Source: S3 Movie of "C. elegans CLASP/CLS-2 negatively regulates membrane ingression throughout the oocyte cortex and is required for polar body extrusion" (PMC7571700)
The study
The authors use live imaging of Caenorhabditis elegans oocytes to ask how the structure of the meiotic spindle relates to the behaviour of the cell membrane and cortex during the highly asymmetric first meiotic division. They compare control oocytes with oocytes lacking one of three spindle assembly proteins (CLS-2, KLP-18 or MEI-1).

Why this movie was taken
It is a control, the reference for the mutant and RNAi oocytes. One oocyte was imaged ex utero (released by cutting open the adult worm) on a spinning disk confocal with a 100x objective during meiosis I. mCherry::PH marks the plasma membrane, shown in black on a light background; GFP::H2B marks histone, so chromosomes, in magenta. Single panel. Each frame projects the 5 focal planes (1 µm apart) covering most of the meiotic chromosomes: sum projection for membrane, maximum projection for histone. The methods give one stack every 10 s; playback is 5 frames per second. No clock or scale bar is visible in the frames supplied.

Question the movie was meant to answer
What does the plasma membrane do over time, near the chromosomes and around the rest of the oocyte, and how do the chromosomes behave relative to it?

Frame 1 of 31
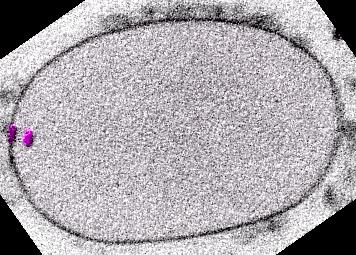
This fertilised-stage *C. elegans* oocyte is in anaphase I, dividing its homologous chromosomes so that one set can be discarded in a tiny polar body while nearly all the cytoplasm stays behind. GFP::H2B shows two compact chromosome sets already separated along an axis perpendicular to the cell surface, the outer one lying against the plasma membrane at one end of the oocyte and the inner one a short way into the cytoplasm. The unlabelled spindle must lie here; in worm oocytes it assembles without centrosomes, and microtubules between the separating sets are known to help push them apart.

Beneath the membrane lies an actomyosin cortex, also unlabelled. From other work, its contractility produces shallow furrows around the oocyte during anaphase, and a contractile ring assembles over the spindle and constricts past the outer set, between the two chromosome masses. The experiment asks how the membrane behaves near and away from the spindle, as a baseline for oocytes lacking CLS-2, KLP-18 or MEI-1.

For now mCherry::PH traces a smooth, continuous outline, with no clear furrow or pocket even beside the chromosomes. Segregation has therefore begun before any obvious membrane deformation, although the outer set's overlap with the membrane may partly reflect projection through several planes.

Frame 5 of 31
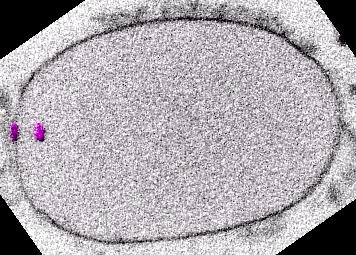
The oocyte is in steady anaphase I elongation: over about 40 s the two GFP::H2B sets move about half as far apart again, centre to centre, by similar steps until the last stack, which is smaller. Nearly all of this comes from the inner set moving deeper into the cytoplasm while the outer set stays at the cell surface. That fits a spindle braced against the cortex, so that microtubules lengthening between the sets, as known from other work (PMC5684144), would drive the retained chromosomes inward; the microtubules are not visible here.

The plasma membrane begins to change too. At the spindle end, the outline flattens and the mCherry::PH line weakens, leaving the outer set level with or slightly outside the neighbouring membrane. This may be the first inward yielding of the cortex around the spindle, though a membrane tilting through the projected planes would also look fainter. Far from the spindle, one shoulder of the oocyte straightens slightly, possibly early cortical contraction. No ingressing furrow is visible yet.

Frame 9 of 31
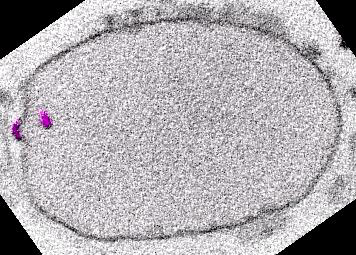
The oocyte is now drawing its cortex inward around the spindle, so the outer chromosome set is left in a small outward bulge, probably the start of the polar body. The mCherry::PH outline on both sides of that set has retreated into the oocyte, while the set itself has barely moved. By the end of the interval the membrane turns inward on either flank, toward the gap between the two sets. This supports the earlier suggestion of cortical yielding and may be the first ingression of the furrow, although no membrane yet crosses between the sets.

Segregation has slowed: the gap grows only about 20% over these 40 s. In the last two stacks the inner set swings sideways and tilts, and the outer set bends into a crescent, so the axis is no longer perpendicular to the surface. Uneven cortical pull or spindle flexing could explain this.

Away from the spindle, the outline flattens along the sides and gains shallow irregularities, consistent with oocyte-wide actomyosin contraction.

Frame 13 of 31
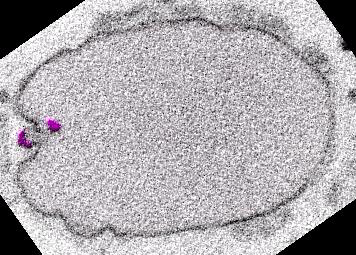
The oocyte is now driving its furrow inward between the two chromosome sets. On both flanks the mCherry::PH-labelled membrane dips past the outer set and converges in the gap, mostly in the last two stacks. Membrane signal now spans much of the gap, but a ring projected through several planes would look similar, so closure cannot be judged.

The GFP::H2B sets stay about the same distance apart while both shift inward by a similar amount and tilt slightly further. Spindle elongation has therefore probably stalled, and the sets are being carried in with the invaginating cortex. This revises the earlier bulge: the nascent polar body now sits in a recessed pocket rather than protruding.

Beside the pocket, the oocyte surface swells into two lobes as the opposite end retreats, suggesting that contraction elsewhere pushes cytoplasm toward the spindle end. Several small furrows now notch the sides too, stronger evidence for oocyte-wide actomyosin contractility.

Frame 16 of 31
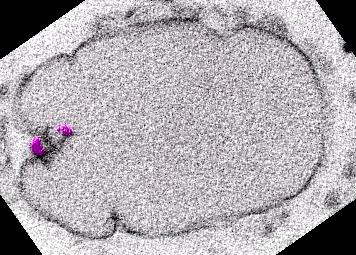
The oocyte is extending its furrow along the spindle toward the retained chromosomes, so the future polar body is being enclosed by a deepening membrane pocket. mCherry::PH signal thickens behind the outer set, briefly resembles a loop, then reaches almost to the inner set along both sides of the gap. In other work on worm oocytes, the contractile ring lengthens into a tube around the midzone, and this membrane may be lining such a tube. Overlapping folds in the summed planes could also produce the dense signal, so scission cannot be claimed.

Both GFP::H2B sets move inward again without separating further, supporting the idea that the invaginating cortex carries them. The outer set rounds up from its crescent.

Elsewhere, one side furrow sharpens into a folded cleft and another on the opposite side deepens, while a small neighbouring notch smooths out. The cortex is therefore still contracting, but individual furrows can relax. The far end continues to retreat.

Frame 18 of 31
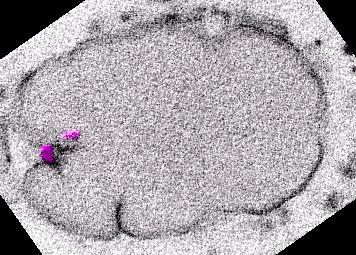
The oocyte appears to be narrowing its membrane pocket between the chromosome sets. The two mCherry::PH-labelled walls first converge to a wedge pointing toward the inner set, then become a single dense strand running from the outer set to alongside the inner one. A constricting tube around the midzone would look like this, but so would a tube tilting within the summed planes, so closure remains unproven. Both GFP::H2B sets move inward with their spacing unchanged, so the pocket is still carrying them rather than the spindle lengthening.

The cortex is also remodelling elsewhere. The folded side cleft becomes a deeper, straight furrow whose walls are pressed together, even though no chromosomes lie there. The notch on the opposite flank nearest the spindle smooths away, while a new shallow step forms farther along the side with the deep furrow. Contractility is probably being redistributed around the oocyte. The far end has stopped clearly retreating.

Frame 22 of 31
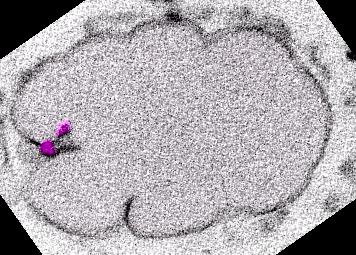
The oocyte is no longer carrying the two chromosome sets deeper together. The inner GFP::H2B set drifts back toward the surface and swings sideways, while the outer set sinks a little further, returns to its earlier depth and compacts into a ball. Their spacing narrows by about a quarter within two stacks and ends about a fifth shorter. Spindle elongation is over, and the midzone may be bending or losing stiffness, though movement out of plane would also shorten the apparent distance.

The mCherry::PH strand stays anchored at the outer set and points inward, but the inner set now lies to one side of it. This weakens the earlier idea that the strand is simply a tube along the axis between the sets; it may be one wall of a tilted pocket, with fainter membrane signal still between the sets. Just outside the outer set, a faint rounded membrane outline appears, possibly cytoplasm being enclosed in the nascent polar body. Scission remains unproven.

The lobe on the inner set's side bulges outward, its membrane folding sharply in to the outer set. The deep side furrow still gains depth, reaching about a fifth of the oocyte's width and curving before it starts to shorten in the last stack. Shallow notches scallop the opposite flank, so global contractility peaks and may be starting to ease.

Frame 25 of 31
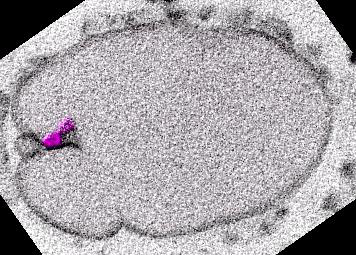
The oocyte is relaxing its global cortical contraction while keeping the membrane folded in around the spindle. Over these 30 s the deep side furrow unzips and shallows: its pressed-together walls mostly part in the first stack, and by the end it is a V-shaped notch with less than half its earlier depth. The scallops on the opposite flank smooth out. Actomyosin tension has probably fallen over most of the cortex, while the spindle-associated membrane is held by a more stable ring or by midzone attachment.

Outside the outer set, mCherry::PH now clearly outlines a small rounded compartment that narrows to a neck at that set, between the two oocyte lobes. Its interior is about as dense as the oocyte cytoplasm rather than pale like the fluid that filled the pocket's mouth about a minute earlier. It is therefore more likely a cytoplasmic bulge of the nascent polar body than an open mouth, although a lobe overlapping in projection could look similar.

The outer GFP::H2B set elongates and moves inward toward the inner set until their signals touch in projection, consistent with a collapsing or tilting midzone. The membrane strand still hugs the outer set's side and curves past it, but no membrane clearly crosses between the sets, so scission is not shown.

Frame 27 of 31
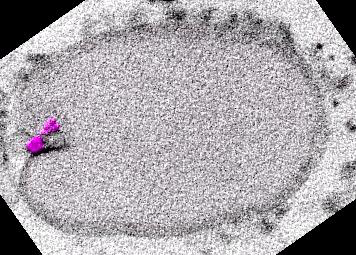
The oocyte is returning to a smooth, rounded shape while its folded-in membrane and both chromosome sets move back toward the surface. The remaining side furrow all but disappears within one stack and does not return, consistent with a further loss of global actomyosin tension. The two GFP::H2B sets shift outward together, mostly in the next stack, probably because the pocket that carried them inward is becoming shallower as the cortex relaxes.

The outer set, again a compact ball, nears the oocyte margin at the mouth of the recess. The small compartment outside it is still outlined at first and then fades to a partial arc, as the outer membrane becomes blurrier around much of the oocyte. A focus shift or surface tilt could explain both, so the fading does not show that the compartment has gone. The sets separate slightly, with a thin histone signal still linking them in projection.

The dense mCherry::PH strand moves with the outer set, and a fainter wall now joins it to outline a small loop beside the inner set. This may be the inner end of the membrane pocket or tube, but scission is still not shown.

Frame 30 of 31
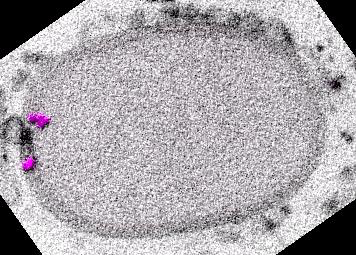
The oocyte is separating its two chromosome sets across a membrane-rich boundary as the pocket flattens out against the surface. In the first 10 s the thin histone link disappears and the distance between the GFP::H2B sets grows by roughly three-quarters, several times faster than early anaphase elongation; it is about twice the starting distance a stack later, then plateaus. The sets move apart mostly along the surface, and the inner one also drifts outward, so renewed spindle elongation is unlikely. More probably the midzone connection gave way, or the relaxing cortex let the pocket evert; rotation of the oocyte could add to the apparent movement.

The inward mCherry::PH strand swings round and becomes a dense band flush with the oocyte margin. It first runs along the inner side of the outer set, between that set and the cytoplasm, and ends mainly between the two sets, with a small membrane loop beside the outer one. The retained set lies just inside the cytoplasm.

Outside the band, a rounded compartment has a distinct outline from the first of these stacks. Its interior is about as dense as cytoplasm, so it may be polar body cytoplasm, but it contains no visible histone. Scission is now more plausible, though the projection shows no closed membrane around the outer set. Elsewhere the oocyte stays smooth, without new furrows.

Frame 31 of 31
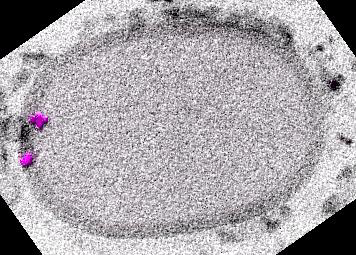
The oocyte has largely settled after its anaphase I contractions. In this last 10 s the two GFP::H2B sets hold their new separation, with only a slight approach that could be drift or tilt. The outer set stays compact at the oocyte margin, and the retained set sits just inside the cytoplasm, its signal shorter and more cross-shaped, probably from rotation or chromosome rearrangement. No renewed spindle elongation is evident.

The dense mCherry::PH band persists between the sets, so the folded or remodelled membrane outlasts the global furrows, and the rest of the surface remains smooth. The rounded compartment outside the band is blurrier but still partly outlined and still cytoplasm-like in density. It may simply be leaving focus, and the change says little about whether it belongs to the polar body.

The movie therefore ends with the chromosome sets apart on either side of a membrane-rich boundary and the outer one placed for extrusion, but polar body scission remains unproven because no closed membrane is seen around that set.

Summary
The *C. elegans* oocyte divides extremely unequally: the spindle separates chromosomes at the surface while actomyosin, unlabelled here, reshapes the membrane around them. Times count from the first frame, at 10 s per stack. From 0 to 40 s the GFP::H2B sets separate, mainly as the inner set moves inward, beneath an almost smooth membrane. By 80 s segregation slows, the membrane yields beside the spindle and shallow irregularities appear elsewhere. From 80 to 170 s the membrane invaginates around the outer set and between the sets, carrying both inward at nearly constant spacing. Meanwhile furrows form, deepen or relax far from the chromosomes; the deepest peaks at about 180–200 s and is less than half as deep by 240 s. Inward transport ends by about 200 s. From about 240 s the sets return toward the surface as the oocyte smooths. Between 260 and 270 s they spring apart, mostly along the surface, and the new spacing broadly holds to 300 s, with dense mCherry::PH between them. Ring constriction is probable; scission is unproven.

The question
The movie answers this partly. It clearly shows two membrane behaviours. Near the chromosomes, one persistent invagination forms, recessing the outer set and driving membrane between the sets (frames 9–18), then becomes shallower while dense membrane remains (frames 26–31). A rounded compartment as dense as cytoplasm appears outside the outer set (from frames 20–21) and may belong to the nascent polar body, though it holds no visible histone. Elsewhere, several furrows ingress without chromosomes and regress (frames 9–27; deepest at frames 19–21). The chromosomes separate before obvious furrowing (frames 1–5), move inward with the pocket (frames 13–18), come closer (frames 18–26), then return outward and separate again (frames 26–31). The movie does not show whether the polar body closes, because projection hides the pocket's topology. A second control oocyte from the same study also draws its chromosomes inward in a pocket and returns the retained set to the surface, but two oocytes cannot establish variability or cause.

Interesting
1. The deep side furrow reaches about a fifth of the oocyte's width with its walls pressed together, far from the chromosomes, then shallows over about five stacks. Control ingressions away from the spindle are usually shallow, and microtubules beneath the cortex are thought to limit them (PMC10569601). This site may have been locally less stiff, and may lack the midzone signals that would stabilise a furrow. The behaviour is clear; the cause is a guess. Image myosin with cortical microtubules, and cut the furrow cortex by laser.

2. The sets separate abruptly between frames 27 and 28, along the surface, as their thin histone link disappears, several times faster than early anaphase elongation. A chromatin or midzone connection may have given way, or the pocket everted. Confidence in the cause is low, since projection could create the link and oocyte rotation could add to the movement. Use faster, finely spaced stacks with labelled tubulin.

3. The oocyte ends roughly a tenth shorter along its long axis than at frame 1, although its furrows have relaxed. Contraction may leave lasting shape change. Cortical granules are known to release their contents during anaphase I, and the space beneath the eggshell is larger at the anterior end (PMC5603424), so secretion may also help part the oocyte from its shell; neither is labelled here. The shortening is fairly certain in this view; volume loss is not, as tilt or rounding could contribute. Measure whole-oocyte volume with an eggshell marker, with and without myosin activity.

